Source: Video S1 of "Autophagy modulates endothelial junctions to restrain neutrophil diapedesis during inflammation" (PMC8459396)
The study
The authors ask whether autophagy in endothelial cells, which line blood vessels, affects how neutrophils leave the blood in inflamed mouse tissue. They delete the autophagy gene Atg5 in endothelial cells and film living, anaesthetised mice by confocal intravital microscopy.

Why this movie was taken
It shows a post-capillary venule segment in the cremaster muscle during reperfusion, after 40 min of ischemia. The mouse is a chimeric Atg5ΔEC animal with a mosaic endothelium: tdTomato-positive cells (magenta) lack Atg5, and tdTomato-negative cells (described as white) are wild type. Endothelial junctions are labelled with a non-blocking anti-PECAM-1 antibody (blue). Neutrophils carry GFP (green) from donor bone marrow; tracked ones were isolated as computed surfaces for clarity, and on-screen labels number them. Methods give one image stack every 60 s. The clock (h:mm:ss) runs from 0:00:00 to 1:58:12, within the first 2 h of reperfusion. The caption gives a 10 µm scale bar, but the view is closer in the last frame than in the first, so it may not apply throughout.

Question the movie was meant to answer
How do neutrophils interact with and cross the wall of this mosaic venule, where, and what happens to the PECAM-1 label there?

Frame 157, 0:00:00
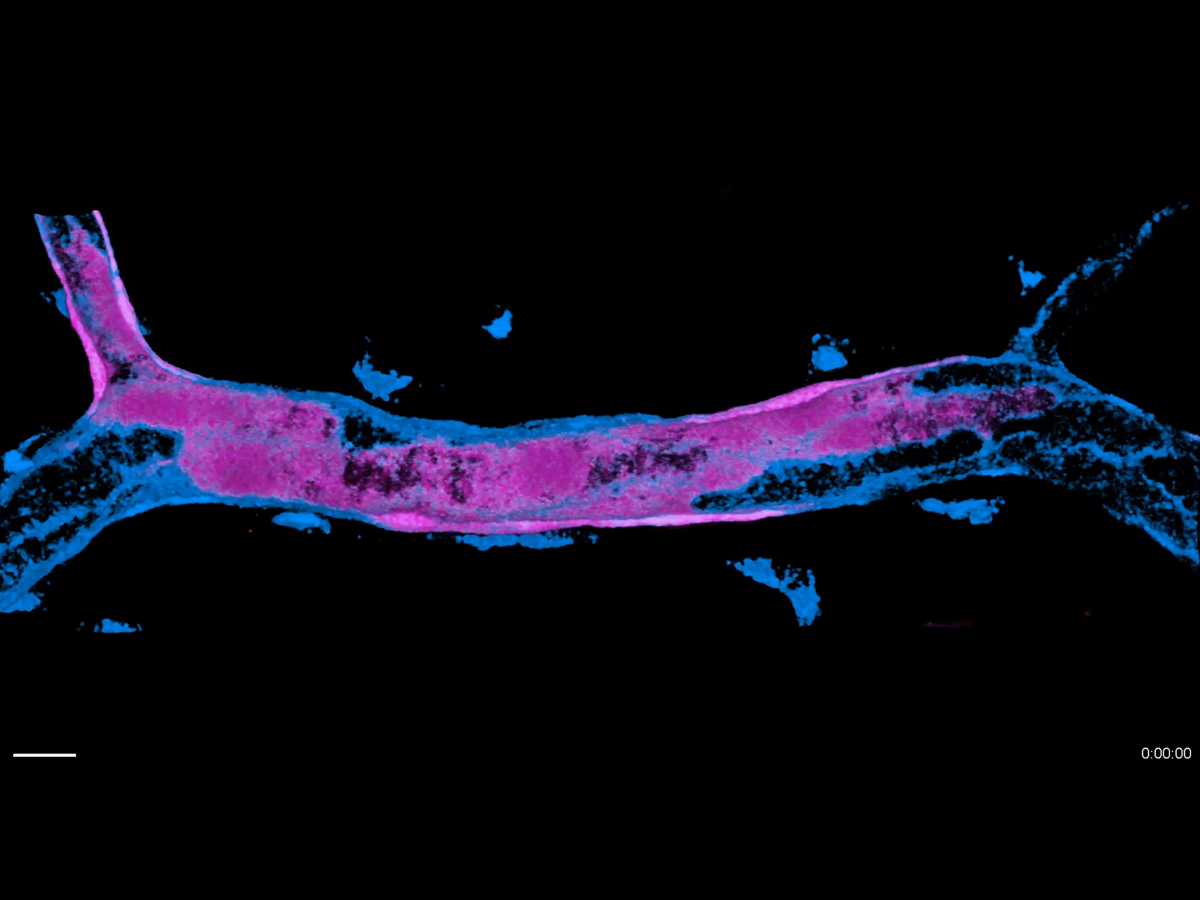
This is a post-capillary venule, the segment of the microcirculation where most neutrophils leave the blood. Flattened endothelial cells line it, joined by junctions that hold PECAM-1, VE-cadherin and other adhesion molecules. Work in other inflamed venules shows the usual sequence: activated endothelium captures neutrophils through selectins, ICAM-1 and integrins, they crawl along the lumen, and most then squeeze between cells, where PECAM-1 on both partners helps guide passage. Reperfusion after ischemia supplies the inflammatory trigger. Autophagy, which needs Atg5, recycles membrane and protein, so it could plausibly alter how much adhesion molecule stays at a junction.

The mosaic puts both genotypes in one vessel under shared flow and stimulus, a built-in control. Here tdTomato-positive, Atg5-deficient cells form a nearly continuous run along the main trunk and into one side branch, while tdTomato-negative cells, outlined by PECAM-1, dominate the other branches and lie along parts of the trunk. Neutrophils could therefore meet junctions between mutant cells, between wild-type cells, or mixed borders.

The wall looks continuous, with no obvious gap, and no neutrophil is displayed yet; because only tracked cells are rendered, others may be present. The PECAM-1-labelled patches outside are probably perivascular cells or capillary fragments.

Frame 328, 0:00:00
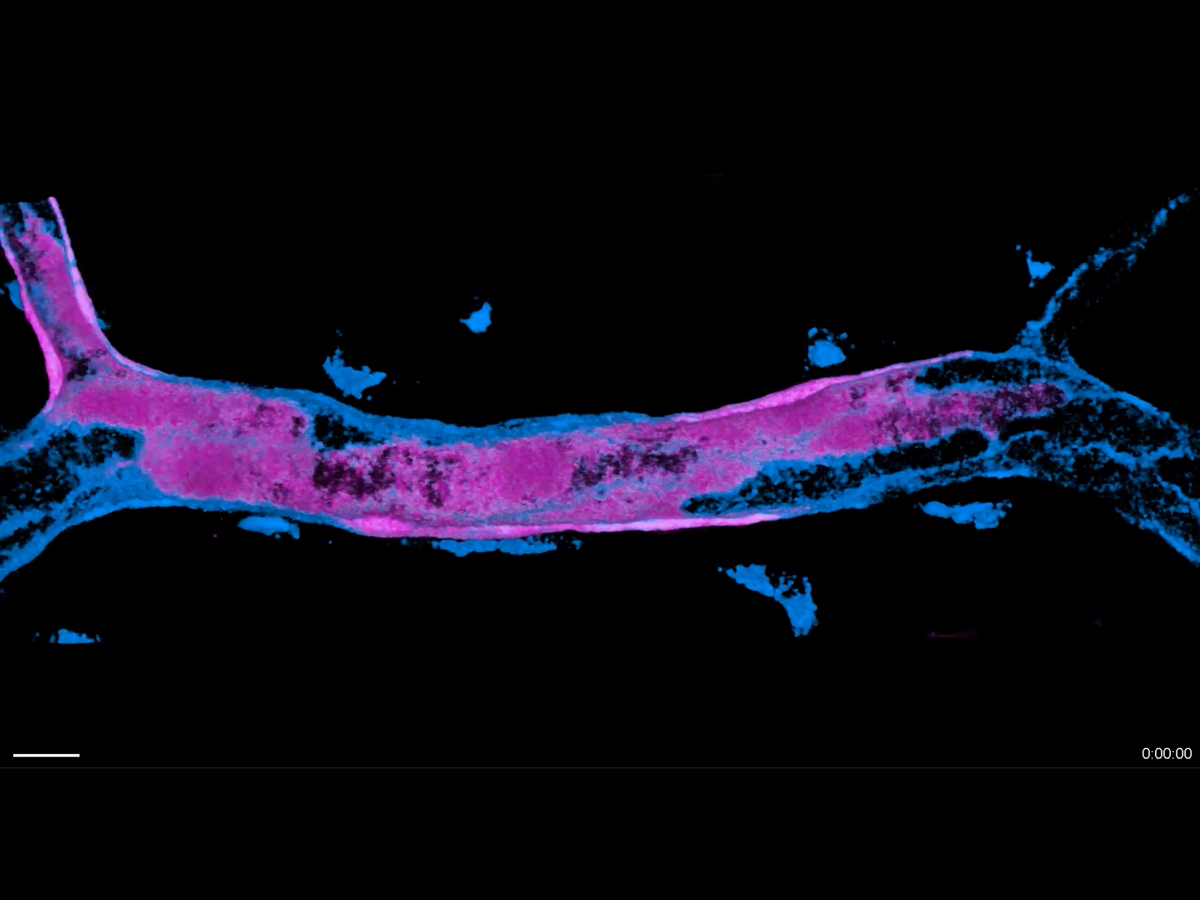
The venule has not changed: the clock is still at zero, and the apparent growth is the view closing in, not dilation of the vessel. The endothelium keeps the same mosaic, its PECAM-1-labelled borders remain unbroken, and no neutrophil is displayed.

The movie's own labels confirm the genotype map. An Atg5-deficient junction lies where two tdTomato-positive cells meet in the trunk, while a wild-type junction separates two tdTomato-negative cells near the branching end. Wild-type cells also wedge in beside mutant ones along the trunk, so a crawling neutrophil could meet both kinds of border within a short distance, under similar flow and inflammatory signals.

This serves as the baseline. PECAM-1 looks fainter over mutant borders partly because tdTomato overlies it, so this view alone cannot show whether losing Atg5 alters junctional PECAM-1 before neutrophils arrive. Later local changes at a given junction will be more informative.

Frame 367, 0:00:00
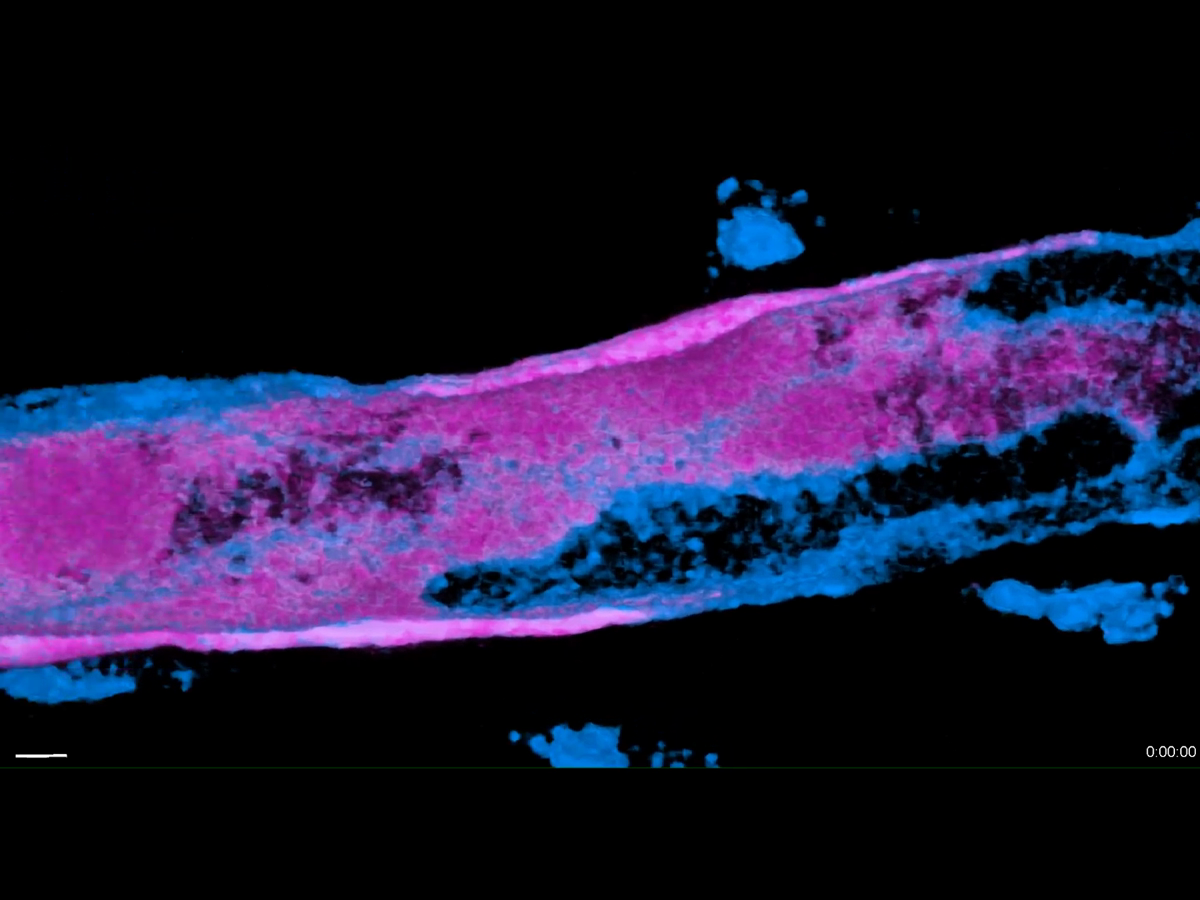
The venule has not changed: the clock is still at zero, so the vessel's apparent widening is again the view closing in. No neutrophil is displayed, and the PECAM-1-labelled borders show no opening.

The closer view does show how closely the two genotypes fit together. A long, tapering wild-type cell, aligned with the vessel as endothelial cells under flow usually are, lies along the trunk with its narrow end wedged between Atg5-deficient neighbours. Its flank is therefore probably a mixed border, where only one of the two cells can carry out Atg5-dependent autophagy.

The Atg5-deficient cells hold tdTomato unevenly. The smooth, filled areas are probably the thicker regions around nuclei, and the mottled dark areas thin cytoplasm. Those dark areas lack a clear PECAM-1 outline, so they should not be counted as wild-type cells without better evidence.

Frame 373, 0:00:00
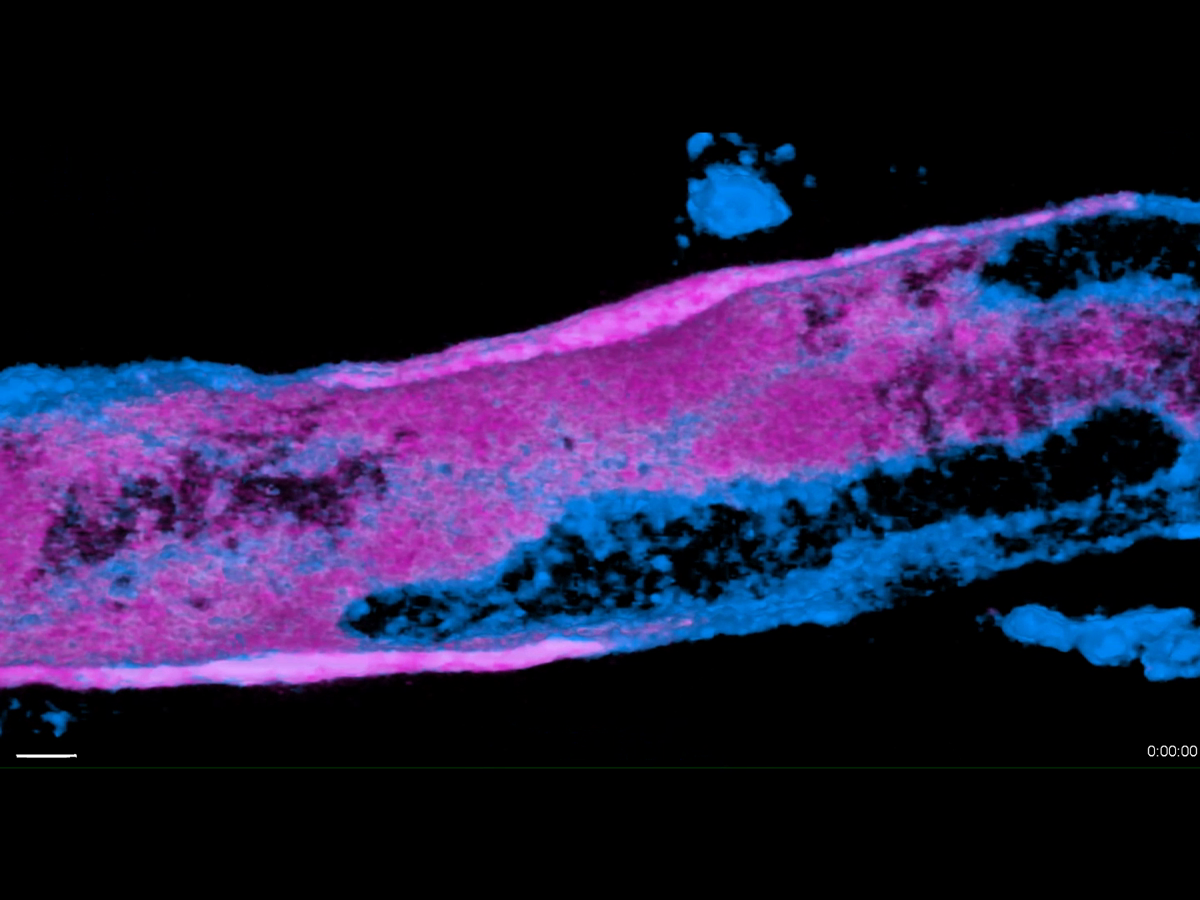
The venule is unchanged: the clock remains at zero, the view is still closing in, and no neutrophil is displayed. The endothelium therefore still shows its starting state, with no opening along the PECAM-1-labelled borders.

At this scale, a diffuse PECAM-1-rich band crosses the tdTomato-positive area, running from beside the wild-type cell toward the next smooth tdTomato-filled region. It is probably where two Atg5-deficient cells meet or overlap, so mutant junctions do seem to carry PECAM-1 before any tracked neutrophil arrives. How much they carry relative to wild-type borders cannot be judged under the overlying tdTomato.

The wild-type cell also has PECAM-1 speckles across its body, inside its strong outline. These may be the smaller pool of PECAM-1 that endothelial cells are known to hold on the free surface and in membrane compartments just beneath junctions, though antibody background could look similar.

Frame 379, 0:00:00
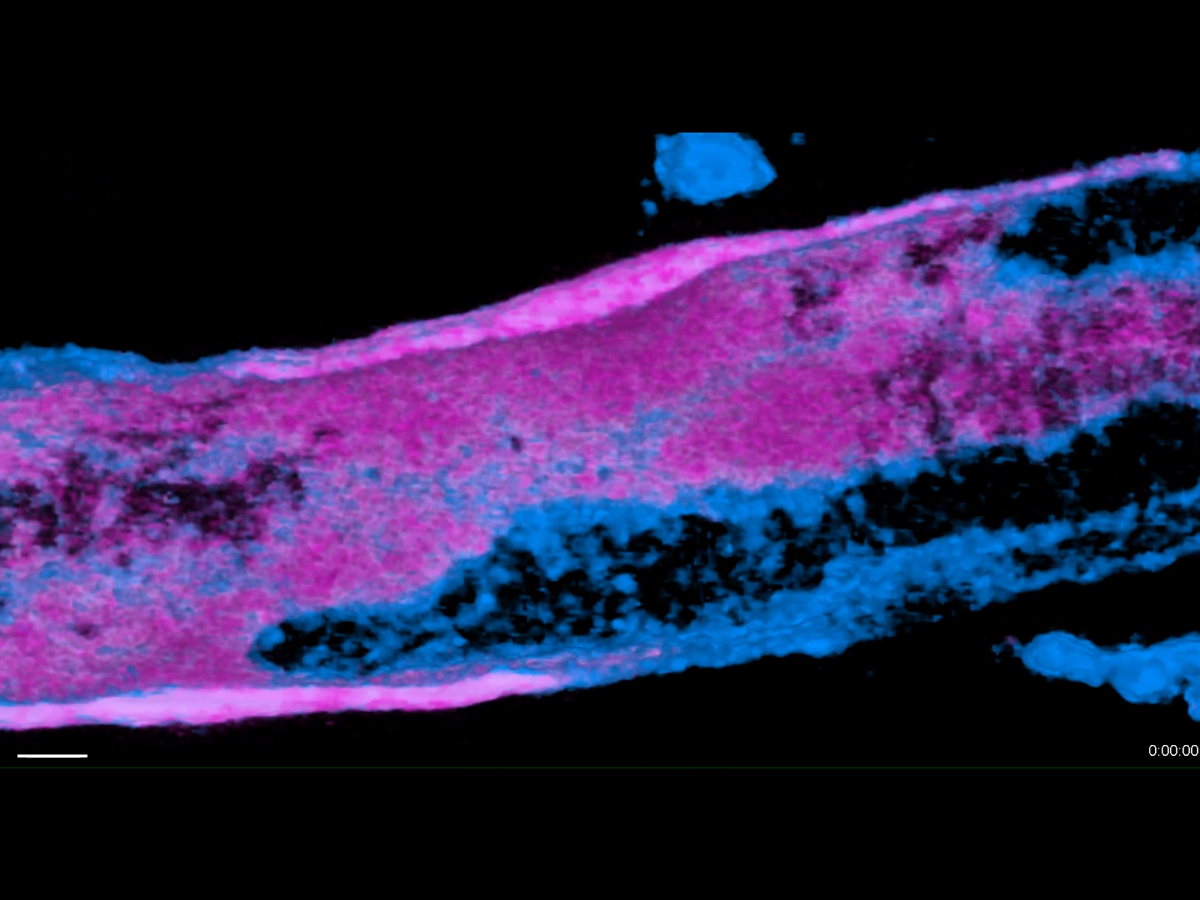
The venule is still at its starting state: the clock reads zero, the wall keeps the same shape while the view closes in, and no neutrophil is displayed. Nothing here yet reports on adhesion, junction opening or PECAM-1 turnover.

The wild-type cell beside the trunk seems to have different neighbours along its length. Near its tapered end, tdTomato-positive endothelium lies on both sides, so PECAM-1 there probably marks mixed borders. Farther along, the outer flank runs into PECAM-1-labelled wall without obvious tdTomato, which suggests a wild-type neighbour, while the inner flank still faces Atg5-deficient cells. One cell could therefore share junctions with both genotypes, a useful comparison if neutrophils arrive here. Its PECAM-1 outline looks too broad to be a single line of contact; overlapping cell margins probably contribute, but limited resolution and surface rendering would broaden it too, so its width should not be read as junction width.

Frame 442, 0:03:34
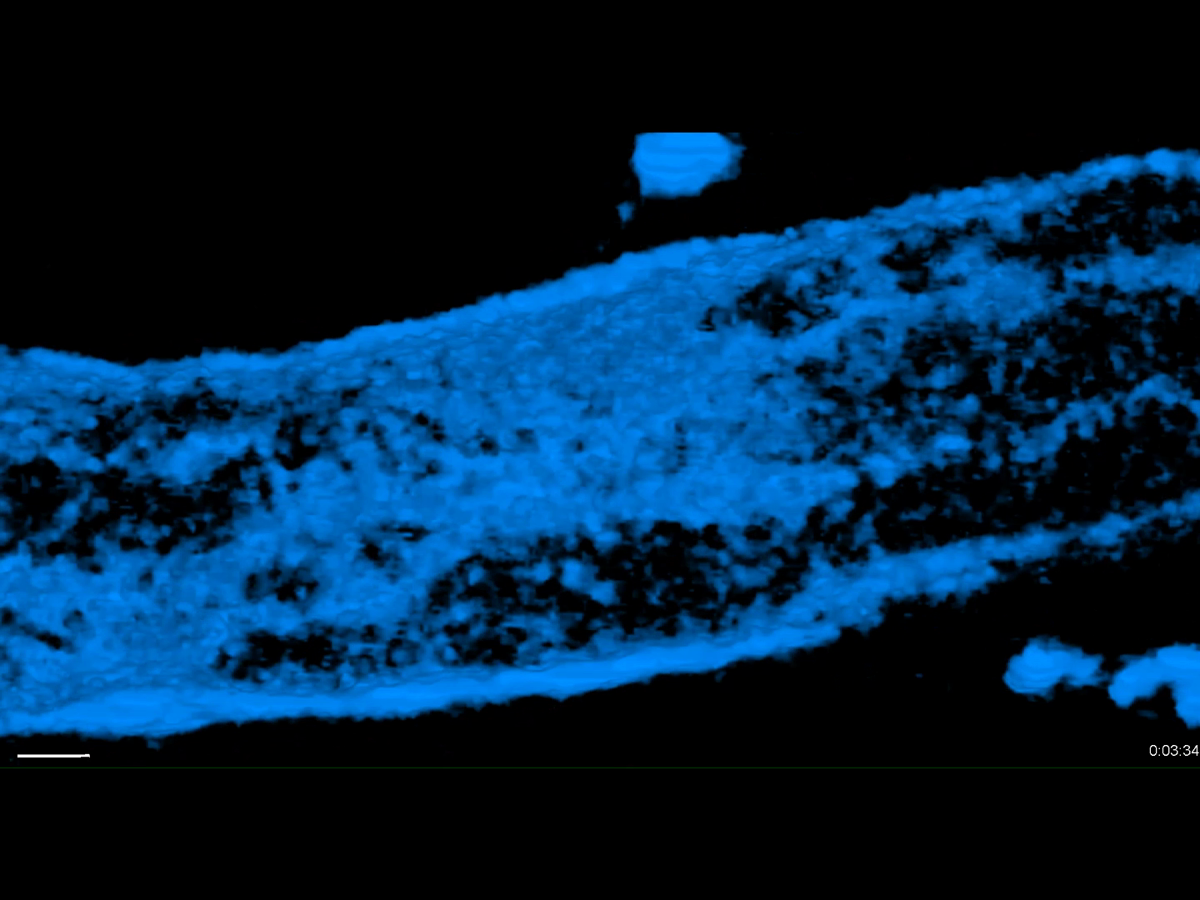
The Atg5-deficient endothelium has not lost its cells: the tdTomato display has been switched off, leaving PECAM-1 alone. No neutrophil is displayed at 3.5 min, and the vessel keeps its calibre and shows no clear opening.

Without the overlay, PECAM-1 is plainly abundant in the mutant territory. It covers about 98% of the zone around the central mutant contact, spreading over the smooth, tdTomato-filled cell areas as well as the band between them, where it is strongest and matches the wild-type cell's border. The earlier impression of fainter mutant borders was therefore probably largely due to masking. So wide a label cannot be a line of contact alone; PECAM-1 on the cell surface or overlapping cell margins probably contributes, though display scaling prevents a fair measurement. The mottled mutant region farther along is PECAM-1-poor, like the wild-type cell's interior.

The wild-type cell's tapered end is less sharply outlined, and the two PECAM-1 strands along its outer flank now look like one. Junction remodelling is possible, but the perivascular patches have changed shape too, so a small tissue or focus shift is at least as likely.

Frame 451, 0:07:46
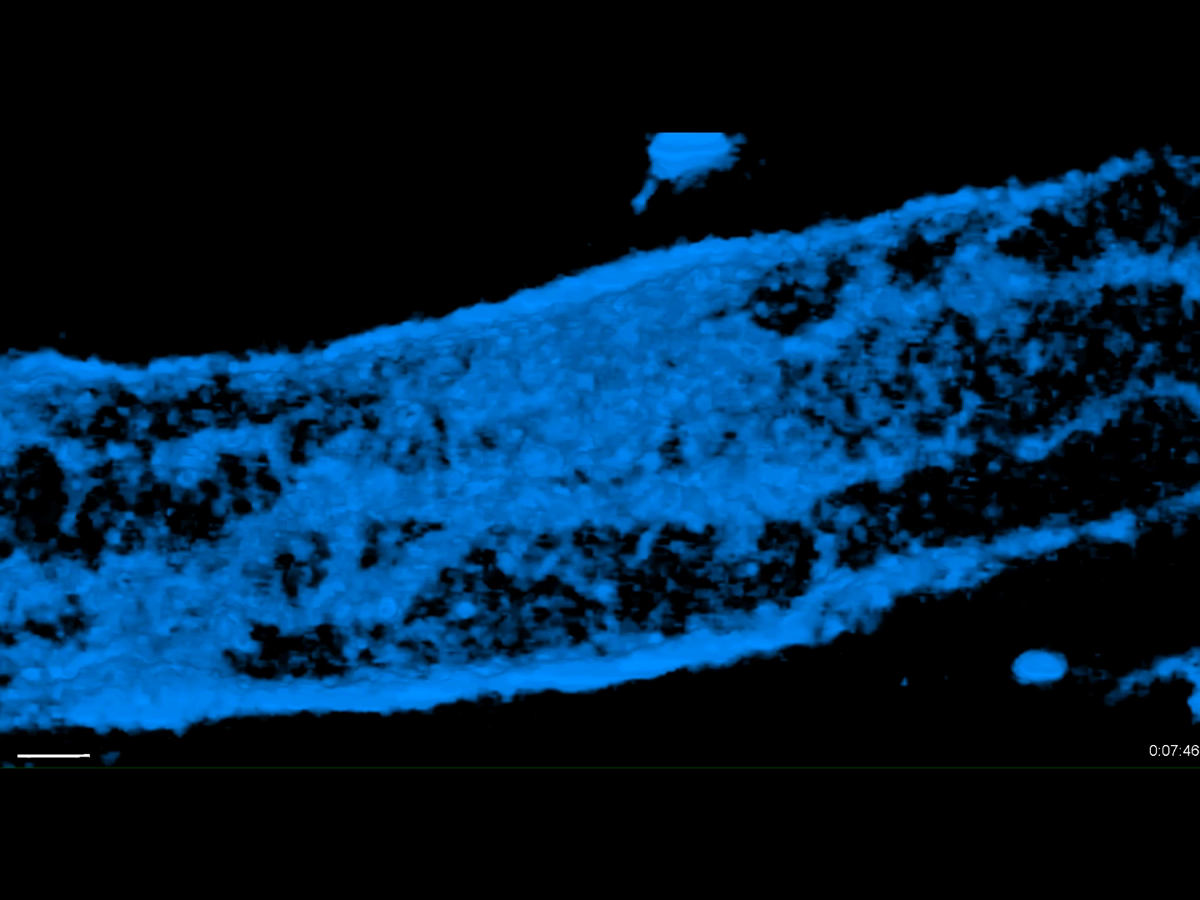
The endothelium holds its junctions steady through nearly eight minutes of reperfusion. The same broad PECAM-1-rich bands enclose the same PECAM-1-poor cell bodies, the venule's calibre is unchanged, and no neutrophil is displayed. PECAM-1 molecules on neighbouring cells bind each other across the contact, which probably helps keep this pattern in place. Individual molecules could still be cycling through the membrane compartment beneath the junction, since a balanced exchange would leave the bands looking the same.

Small breaks in the thinner strands appear and close again between neighbouring time points, without enlarging into a lasting pore, so they are not evidence of junction opening. The perivascular patches argue for tissue movement: one slips in and out of the edge of the imaged volume, while another shrinks to a small oval. This makes junction remodelling a less likely explanation for the earlier change along the wild-type cell's outer flank. Reperfusion alone has therefore caused no visible large-scale PECAM-1 loss here so far.

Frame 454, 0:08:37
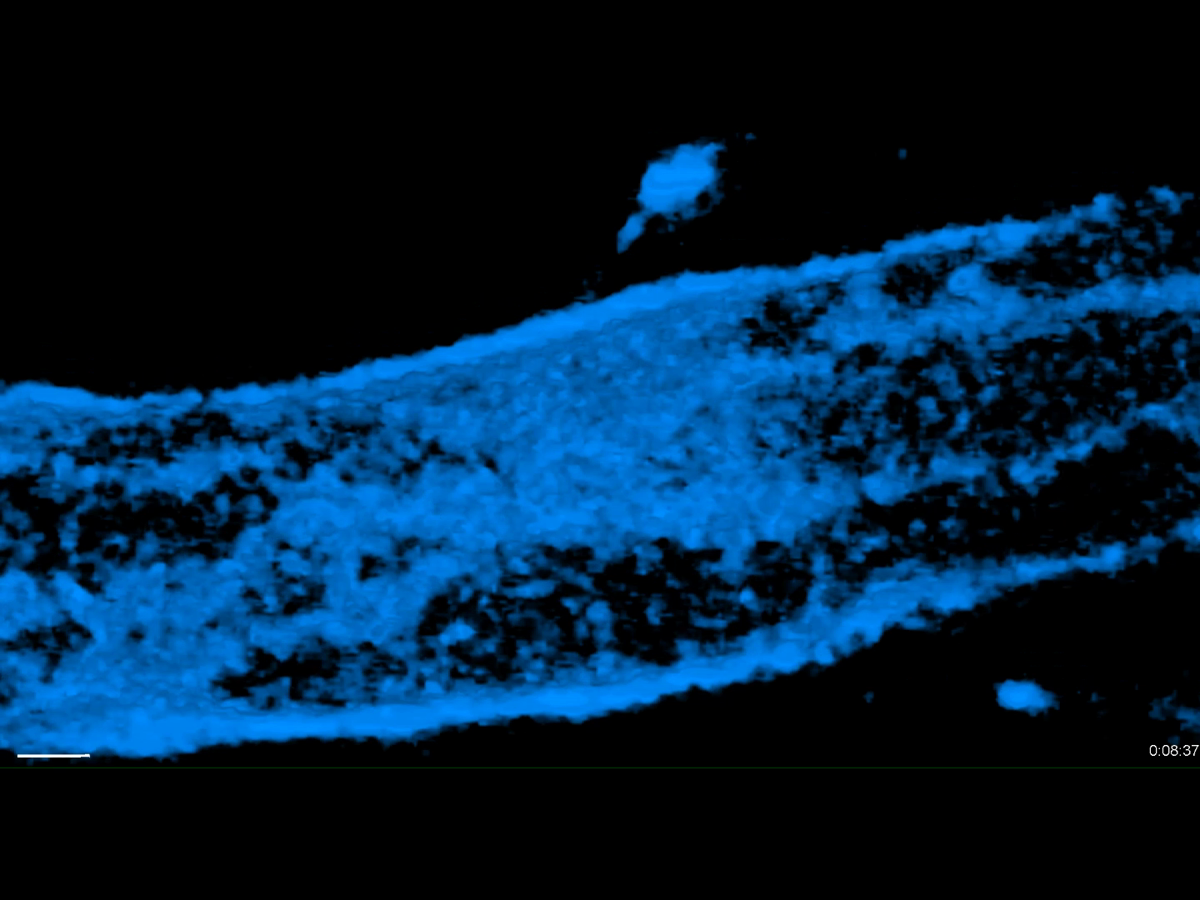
The venule has been carried sideways as a unit, with little sign that its endothelium has rearranged. Both walls and the nearby perivascular patch move the same way by a similar amount, about a third of a typical endothelial-cell-body width, in under a minute, while the vessel's calibre and main PECAM-1-rich bands are kept. This is probably movement of the cremaster muscle or drift of the preparation. The patch, previously cut off flat at the edge of the imaged volume, now shows its whole rounded body, supporting the earlier reading of tissue movement.

The endothelium offers no convincing candidate for a pore. Small dark pinholes lie within the PECAM-1-rich bands, as they did at earlier time points, but none is bounded by a distinct ring of label or stands out in size from the mottling elsewhere. In other venules, PECAM-1 can outline the pore that a neutrophil opens at a junction; with no neutrophil displayed, nothing of that kind is seen here, and the junctions still appear closed.

